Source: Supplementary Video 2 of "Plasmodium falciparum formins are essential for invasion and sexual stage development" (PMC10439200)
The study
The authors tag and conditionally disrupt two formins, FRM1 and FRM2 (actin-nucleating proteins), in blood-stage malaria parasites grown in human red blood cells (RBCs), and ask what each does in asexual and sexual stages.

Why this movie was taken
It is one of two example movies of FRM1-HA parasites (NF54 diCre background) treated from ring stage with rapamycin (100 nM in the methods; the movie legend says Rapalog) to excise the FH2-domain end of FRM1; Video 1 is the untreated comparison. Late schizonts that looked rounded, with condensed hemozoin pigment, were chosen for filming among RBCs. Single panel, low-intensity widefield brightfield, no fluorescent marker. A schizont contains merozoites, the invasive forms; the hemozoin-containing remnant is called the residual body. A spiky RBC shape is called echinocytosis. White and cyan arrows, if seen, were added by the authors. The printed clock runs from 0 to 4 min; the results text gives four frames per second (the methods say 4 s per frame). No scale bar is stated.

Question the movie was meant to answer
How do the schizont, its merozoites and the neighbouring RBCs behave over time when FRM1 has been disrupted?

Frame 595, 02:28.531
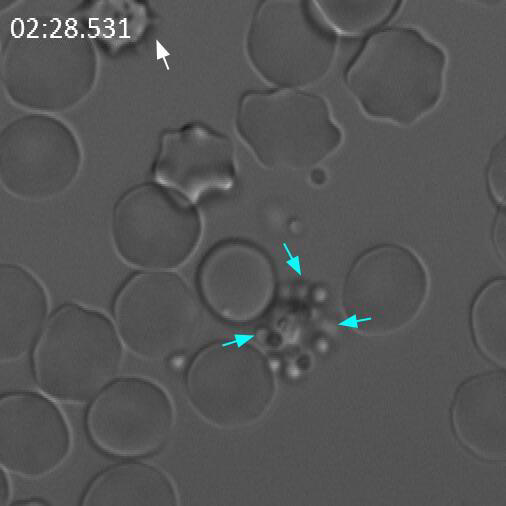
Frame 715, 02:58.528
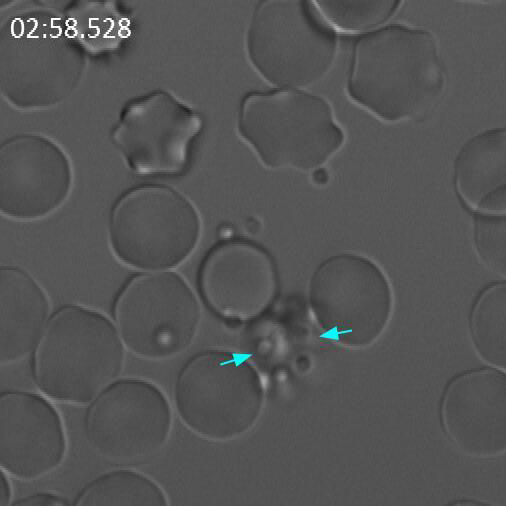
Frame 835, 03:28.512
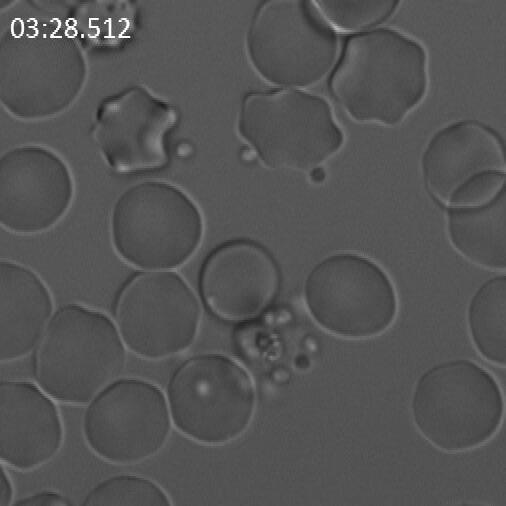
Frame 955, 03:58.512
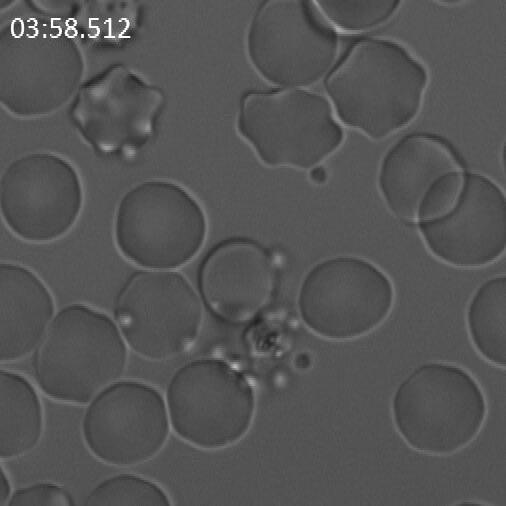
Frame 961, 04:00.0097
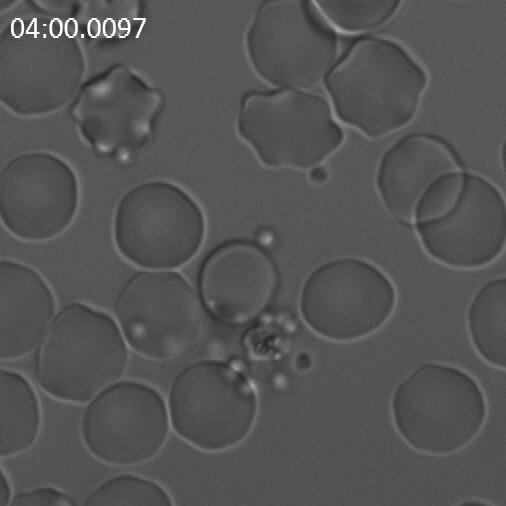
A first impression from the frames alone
One apparently retained merozoite stays still while the residual body moves, so it is probably stuck to the glass rather than tethered. Seen: from about 02:24 to 04:00 a dark merozoite keeps almost the same place in the field, with excursions well under one body width. The hemozoin meanwhile shifts by several body widths and its other companions wobble with it. A tether to the residual body should make the two move together. This changes my earlier reading, in which the group was held by slack tethers. Inference: the merozoite may have adhered to the coverslip; its constant dark contrast fits a fixed height. The nearby group would then mix tethered, glass-bound and free merozoites, so counting bodies near the hemozoin overstates failed separation.

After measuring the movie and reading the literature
One parasite near the remnant barely moves
Beside the remnant of one burst malaria-infected cell, one parasite-like body stays fixed for about two minutes while the remnant and its other companions move, so it is probably stuck to the chamber floor, although a hidden slack thread to the remnant was not ruled out.

What could not be tested comes first: there is no z-stack, flow, coated-glass comparison or membrane dye, so the cause of the stillness is inferred. The case is one body in one group.

After this FRM1-disrupted schizont bursts, a pigment-containing remnant is left with a loose ring of merozoite-like bodies, some labelled tethered by the authors. One dark body at the outer edge behaves differently. From frame 577 to 961 it matches its template in 178 of 193 frames, with a standard deviation near 0.75 px against a width of about 14 px. It was already in place at about frame 481. Of 11 long track fragments near the group at the end of the movie, it alone is still on both axes; the other ten have standard deviations of 1.3-4.7 px. The pigment ranges over about 20 px on each axis, and its distance from the dark body varies from 24 to 38 px. The observation is confirmed.

Attachment to the chamber floor fits best, because a free body would diffuse micrometres in this time (standard physics). Bodies over RBC discs are nearly all bright (24 detections to 1), which suggests that dark means low. A second body drifts, turns dark and stops at about frame 379.

Several results weaken this. The stopped body touches an RBC that is itself nearly still, so the RBC may hold it. Other dark tracks near the group move, so darkness is not proof. The dark body and the pigment show weak positive step correlation in y, 0.26-0.34. Its history before frame 481 could not be traced, so it may not be a merozoite. A slack thread would be invisible and need not pull. 'Stuck' is likely; 'rather than tethered' is about even.

A stationary dark body is also present in each of the two other movies, once in treated Video 3 and once in untreated Video 1. Neither belongs to a residual-body group, and the Video 3 body lies close to an RBC. Nothing here links sticking to FRM1.

The paper states the anchoring in words, and Fig. 2 plots contacts and invasions, so no plotted value seen depends on this body. The nearest opened paper, on actin-1 knockout, shows real membrane continuity with the food vacuole, so tethering as a class is well founded. What remains is a modest caution: a body near the pigment is not necessarily tethered to it.

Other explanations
1. Floor-bound AND joined by a slack thread, ~30% (within the 80%). For: A lies at the edge of the group, within 24-38 px of the hemozoin, with weak y coupling. Against: no thread is seen, but none could be resolved.
2. Tethered only, ~10%. For: the authors' legend for this group. Against: a slack tether alone should leave A diffusing, and a stiff one should move it with the hemozoin.
3. Held between neighbours or against an RBC, ~5%. Against: open medium outside, and no RBC in contact.
4. Not a merozoite (vesicle, debris), ~10%, overlapping the others. A could not be followed back before ~frame 481, so its identity and origin are unproven.
5. Dirt in the optics or repeated frames, <2%. Against: the spot was not steadily dark before ~frame 460, residual jitter ~0.5 px, no duplicate frames.

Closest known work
Nearest opened: PMC5557482 (actin-1 knockout). Same: merozoites stay attached to the food vacuole after egress, and some are free. Differs: membrane continuity is shown directly (76% of food vacuoles), and glass-bound bodies are not discussed in the passages read. PMC13212327 (review, opened): reports, citing Yahata et al. 2021 (not found, not opened), that merozoites glide on substrates and that ACT1 or GAP45 loss impairs it. Same: merozoites engage artificial surfaces. Differs: movement, not a still body. PMC10439200 (source, opened): tethering, unquantified. PMC3323635 and PMC5473411: abstracts only. Left as new: one measured stationary body beside one residual body, as a scoring caution.

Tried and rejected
Blob tracking at sigma 3 locked on rings. B was first mis-placed and corrected in a check. Hemozoin trackers jumped to arrows or RBC edges and were replaced in a check. Companion track D slid on to an RBC edge and is not used. A second Video 3 body moved and gave no usable match. Hough circles were too unstable to show that the Video 3 body is independent of its RBC. The first Video 1 template was contaminated by an RBC edge, redone in a check. B as a clean glass control was dropped because its RBC is also nearly still. A claim that FRM1 loss leads to sticking was dropped. A as an anchor for the whole residual body was dropped, because the hemozoin kept shifting.

